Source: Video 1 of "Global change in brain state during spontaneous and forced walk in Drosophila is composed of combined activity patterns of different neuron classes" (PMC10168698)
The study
The authors record calcium signals from the whole brain of head-fixed adult female flies by fast light field microscopy, while filming what the fly does with its legs free, and ask how brain activity relates to behaviour.

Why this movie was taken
It is an example recording of a fly that both walks and grooms. GCaMP, a calcium sensor, is expressed pan-neuronally (exact driver and GCaMP version not stated for this movie); the signal is mainly from neuropil and serves as a proxy for neuronal activity. Left: infrared camera view of the fly on a patterned ball. Middle: fluorescence change (ΔF/F), shown according to the methods as a maximum projection of the reconstructed, motion-corrected brain volume; brighter means a larger calcium signal. Right: a grey brain image, probably an anatomical reference or template (not explained). The back of the head is opened for imaging. Playback is accelerated by an unstated factor; no clock or scale bar is printed, and some frames are repeated.

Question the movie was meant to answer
How does calcium signal across the brain relate, in place and time, to what the fly is doing?

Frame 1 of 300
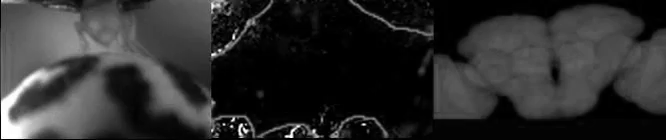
The system is the brain of an awake adult fly whose head is fixed but whose legs are free to turn a ball or groom. Its central brain holds dense neuropils, where neurons synapse, flanked by the optic lobes, all outlined in the grey brain image. When neurons fire or receive strong input, calcium enters through voltage-gated channels and some receptors, and GCaMP brightens; because the sensor is pan-neuronal, each patch of neuropil reports the summed activity of many cells, slowed by the sensor's kinetics. Descending neurons carry commands from the brain to leg circuits in the ventral nerve cord, while ascending neurons return information about leg movement. Calcium that changes with behaviour could therefore reflect command, sensory feedback or arousal, and timing alone will only partly separate these.

At this moment the central neuropil is almost uniformly dark, so its calcium sits close to the baseline used for ΔF/F; the neurons need not be silent, since steady firing is absorbed into that baseline. The bright rims and specks at the margins are probably edge effects where baseline fluorescence is low, not neural activity. The fly is on the ball with its forelegs visible below the head, but one frame cannot show whether it is standing, walking or grooming.

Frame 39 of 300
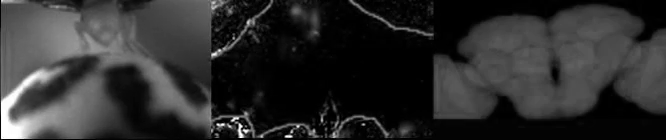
The fly is at rest, yet a small part of its dorsal brain becomes active. The ball's pattern stays in place and the forelegs hold the same posture, so there is no visible walking or grooming, and most central neuropil stays near baseline. Against that quiet, GCaMP rises in a rounded patch of dorsal neuropil beside the midline, early and then sustained. Later a neighbouring vertical streak with a small foot at its lower end brightens, after only faint flickers before. A thin inverted V along the ventral midline brightens with it.

Neurons in the patch are probably firing more, or receiving more input, together. Because the legs are still, feedback from stepping is an unlikely cause; internally generated activity, modulatory neurons or an unseen movement such as the proboscis or abdomen remain possible. The streak could be a mushroom body lobe or a midline tract, but a projection through depth cannot settle which. The V looks like an edge around a gap, so a slight shift of brain or oesophagus may add to the streak's rise. Such local activity contrasts with a brain-wide state change, which has not occurred here.

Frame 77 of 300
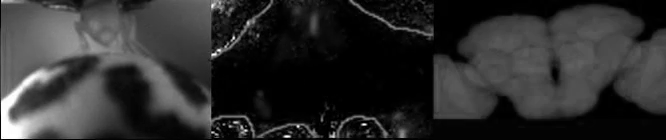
The fly stays at rest, with ball and forelegs unchanged, while the set of active neuropil regions slowly shifts. The vertical streak climbs to a peak by about frame 47, then loses roughly a third of its brightness but stays lit. The rounded dorsal patch holds until about frame 52 and then falls to about half, so its neurons probably fire less or receive less input. The partial mismatch suggests at least partly separate populations rather than one shared drive.

The thin inverted V at the ventral midline peaks with the streak and is almost gone by the end. That match hints that a slight movement of brain or oesophagus adds to the streak's peak, but the streak outlasts the V, so displacement alone explains it less well.

On one side, low in the lateral brain, a compact spot present since the start keeps a nearly constant calcium signal, resembling steady activity in a few processes or a small neuropil compartment. Only at the end does a fainter, elongated patch appear just below it, perhaps the start of a local response; one moment cannot show whether it will last.

Without visible leg movement, stepping feedback again explains this poorly, and most neuropil is still near baseline.

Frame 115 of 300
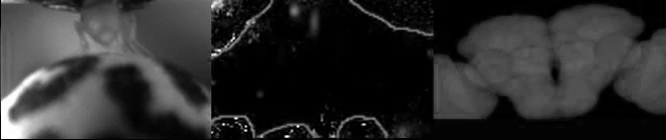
The fly's brain keeps producing local activity at rest: ball and forelegs hold still while calcium rises and falls in different small regions. The rounded dorsal patch, nearly dark at the start, returns faintly about midway and then grows until it is brighter than the vertical streak. The streak stays lit throughout, strongest around the middle and weaker at the end as the patch rises. Their opposite trends add support for at least partly separate populations, and the patch's return shows that its earlier fading was a pause rather than a lasting loss.

In the low lateral brain, the elongated patch proves short-lived: it dims early, recovers only faintly, then disappears. The compact spot beside it stays nearly constant, so the two probably belong to different neurites or compartments, one tonically active and one transient.

Recurrence without leg movement fits ongoing internal or modulatory activity, though unseen movements or sensory input remain possible. Most neuropil remains near baseline, with no brain-wide change.

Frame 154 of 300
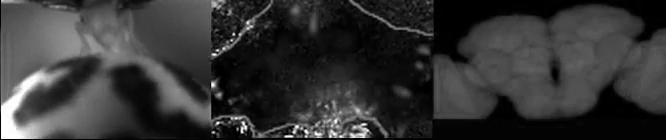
The fly leaves rest and its brain switches from small local signals to a broad response, strongest in the ventral brain. While ball and legs hold still, the dorsal patch brightens to a peak near frame 125, then fades slightly. At frame 144 the forelegs stir and the ball rocks sideways and back, and within a frame calcium starts to rise around the ventral midline. It climbs steeply to the end of the interval and more weakly across much of the central neuropil, with separate lateral spots also brightening, while the streak persists. From about frame 152 the lower face bulges down toward the ball, probably the proboscis starting to extend.

The ventral focus probably lies in the gnathal ganglia, which receive more descending-neuron branches than any other brain region (PMC6019073) and are a main target of ascending neurons that signal walking, eye grooming or proboscis extension (PMC10076225). Leg command, leg feedback and mouthpart control could all drive it; the fainter spread could reflect arousal or wider feedback. Movement and calcium start together at this sampling, so neither can be said to lead. Brain movement may add some of the marginal speckle, but explains the interior spread less well.

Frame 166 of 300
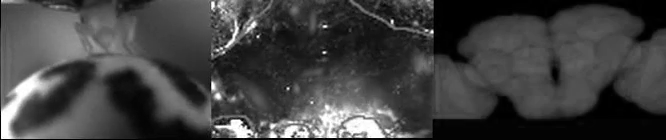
The fly is now moving its legs and probably its mouthparts, and the calcium rise begun at the previous frame grows and spreads. GCaMP climbs steadily in the ventral brain near the midline, then more weakly through most of the central neuropil. Meanwhile the dorsal streak loses contrast and the lateral spots blur into the rising background, so a widely shared signal now dominates the separate local ones.

The forelegs shift and the ball turns through a small angle, then rolls back by about as much sideways and almost stops. For most of the interval a broad lobe reaches down from the lower face to the ball, best explained by an extended proboscis, though a foreleg drawn across the face could look similar. This is not sustained walking: a postural adjustment, hesitant steps, grooming or probing the ball would fit. The broad rise continues after the ball slows, so calcium does not simply follow ball speed.

Proboscis motor control or ascending signals about proboscis extension, which reach the gnathal ganglia (PMC10076225), may therefore add to leg command and feedback in the ventral focus. Brain displacement, perhaps helped by the mouthparts, probably exaggerates the brightest ventral margin and the new midline dots, but less readily explains the smooth interior rise.

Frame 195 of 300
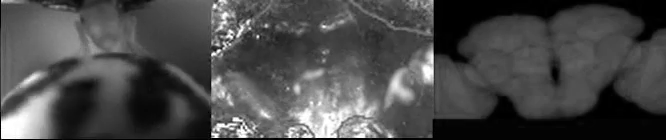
The fly now turns the ball in earnest, and its brain activity becomes more regional on top of the broad rise. The ball first drifts one way, pauses and backs up, then sweeps the opposite way in large steps, with one short reversal, while the forelegs keep changing posture. This fits walking with a turning component better than grooming.

Calcium in the ventral midline neuropil stays high throughout, as expected if descending commands and leg feedback both continue. In the lateral brain, a small spot appears on one side during the first drift and grows into a large curved domain through the sweep. An oblique band on the opposite side brightens about as much overall, though less sharply, with its strongest point at its lower end. An elongated patch near the midline also strengthens. The lateral domains, near the optic lobes, may carry visual motion signals or walking-related input. Because both sides respond, their different shapes are weak evidence for turning, and unequal imaging or brain tilt could produce them.

The saturated ventral margin fades while the interior signal persists, supporting a partly displacement-driven edge. The new dorsal row of specks could be neural or edge signal.

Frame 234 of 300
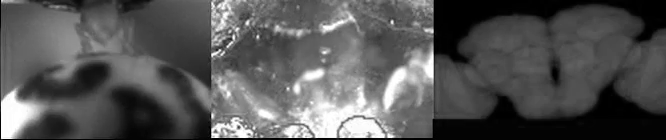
The fly's brain activity climbs to a plateau while the behaviour becomes mixed. The ball keeps sweeping early, then only rocks sideways in brief jerks and is almost still around frames 223–228, before turning strongly at the end. During the slow phase the forelegs keep changing posture and meet beneath the head, where they stay nearly motionless for a few frames, then part as the ball turns. That could be a pause, bracing or a short contact between the legs; no rubbing rhythm is seen, so grooming is not shown.

The main rise comes with the early sweep: the elongated patch near the midline and the curved lateral domain, now a bright crescent, strengthen until about frame 214, and the interior signal climbs with them. In the slow phase the interior slips by only about a tenth while the ventral midline stays high. Calcium therefore follows ball speed weakly at most; continuing leg commands and feedback, sustained arousal or slow sensor decay could maintain it. Visual motion from walking explains the lateral domain less well on its own.

The spreading ventral saturation and sharpening dorsal line are probably partly displacement effects, so they are weak evidence for increased firing.

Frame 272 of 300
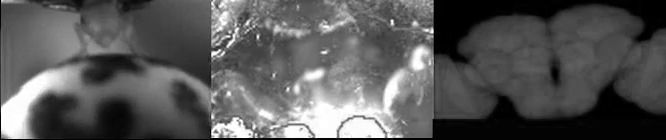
The fly stops, and its ventral brain activity sinks with it, then surges when the legs move again. The forelegs rest apart on the ball, and from about frame 237 to 250 legs and ball are almost still, apart from one small settling shift. GCaMP around the ventral midline falls by about a quarter over this pause and the neuropil above it by less. At frame 251 the forelegs stir and the ventral signal rises at once, overtaking its earlier level within a few frames, before the ball begins its large roll near frame 259. The roll carries the ball's top mostly toward the camera, unlike the earlier sideways sweep. If the camera faces the fly, that is a backward step or push.

This fall and return ties ventral calcium to leg activity more closely than to ball travel, as expected for command or leg feedback. The gradual fall could include sensor decay, and most neuropil stays far above the resting level, so a slower active state probably persists beneath.

Other regions do not follow: the midline patch dims slightly and recovers little, while the crescent's upper part keeps fading after movement resumes and recovers only late. Fresh specks and margin lines appear as the legs restart, so brain displacement probably exaggerates the ventral surge.

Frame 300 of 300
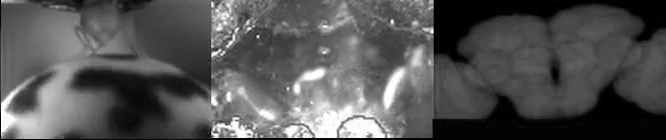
The fly keeps moving in separate steps, while its ventral brain activity falls from its earlier peak. The ball makes one large jump, with its top moving toward the camera and sideways, recoils slightly, creeps and then rolls again at the end. The forelegs first spread on the ball, then bunch to one side of the head. This fits uneven stepping or pushing better than a steady gait, although a brief grooming reach is possible.

GCaMP around the ventral midline is high through the first jump, then recedes and breaks up by the end, although the ball is still rolling. Ventral drive or feedback therefore does not simply scale with ball movement, though reduced brain displacement could contribute to the loss at the margin. The elongated midline patch lengthens and brightens again, so its dimming was temporary. The lateral crescent fades at its upper end but stays strong below, suggesting separately driven compartments. The brain ends still active, with no return to the resting pattern.

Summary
Pan-neuronal GCaMP reports summed neuropil calcium while descending neurons carry commands to the leg circuits and ascending neurons return feedback. From frame 1 to 143 the fly rested with still legs. Most neuropil stayed near baseline, but small regions were active: a dorsal patch beside the midline came and went, a neighbouring streak persisted, and a low lateral spot stayed nearly steady. At frame 144 legs and ball began to move, and calcium rose together with them, steeply in the ventral midline neuropil, probably the gnathal ganglia, and more weakly across the central brain. The proboscis probably extended at about frames 152–166. Through frames 180–214 the ball swept sideways, and an elongated patch near the midline and lateral domains on both sides strengthened to a plateau. At frames 237–250 the fly paused and ventral calcium fell by about a quarter, then surged when the legs moved again. Uneven stepping followed to frame 300, with the ventral signal partly receding. The brain never returned to its resting pattern.

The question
The movie answers this partly. Calcium clearly differs between rest and leg movement: it is sparse and local at frame 77, and broad with a ventral emphasis at frames 166 and 234. Its rise starts within a frame of movement onset, and ventral calcium falls in the pause and returns as the legs restart, so it follows leg activity better than ball travel. Sampling cannot show which leads, and command, feedback, mouthpart control and arousal remain inseparable here. Walking and grooming cannot be compared securely, because no clear grooming is seen; the forelegs only meet briefly near frames 225–228. In similar recordings, walking raised calcium across the brain, also in visually impaired flies, whereas grooming raised it only locally (PMC6395010). Brain displacement probably inflates the margins.

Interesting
1. Resting activity in the dorsal patch and streak follows partly separate time courses (frames 39–115). This could be internal or modulatory drive to distinct populations. I am fairly sure they differ, but unsure of their identity, and part of the streak's first peak coincides with a ventral edge signal that suggests slight movement. Record candidate mushroom body or modulatory lines while filming the proboscis and abdomen.

2. Ventral calcium falls during a short pause and returns with leg movement, while most of the brain stays far above rest (frames 237–257). This suggests a fast leg-related signal on a slower active state; in other work most neurons followed running over seconds to a minute (PMC10495430). My confidence is moderate. In the paper's companion movies, brain calcium rises strongly when an intact fly is forced to walk, but not in a fly whose brain–nerve cord connection is cut, which favours ascending signals. Silencing ascending neurons during spontaneous walking, with leg joints and proboscis tracked and sensor decay modelled, would test this.

3. The midline patch and lateral crescent vary separately from the ventral signal (frames 234–300), perhaps reflecting turning or specific leg actions. My confidence is low: both may lie beside low-baseline gaps, near the oesophagus and the optic lobe border, where displacement mimics activity. Image a calcium-insensitive fluorophore alongside GCaMP, register the volume to an atlas, and compare left with right turns, in light and darkness.

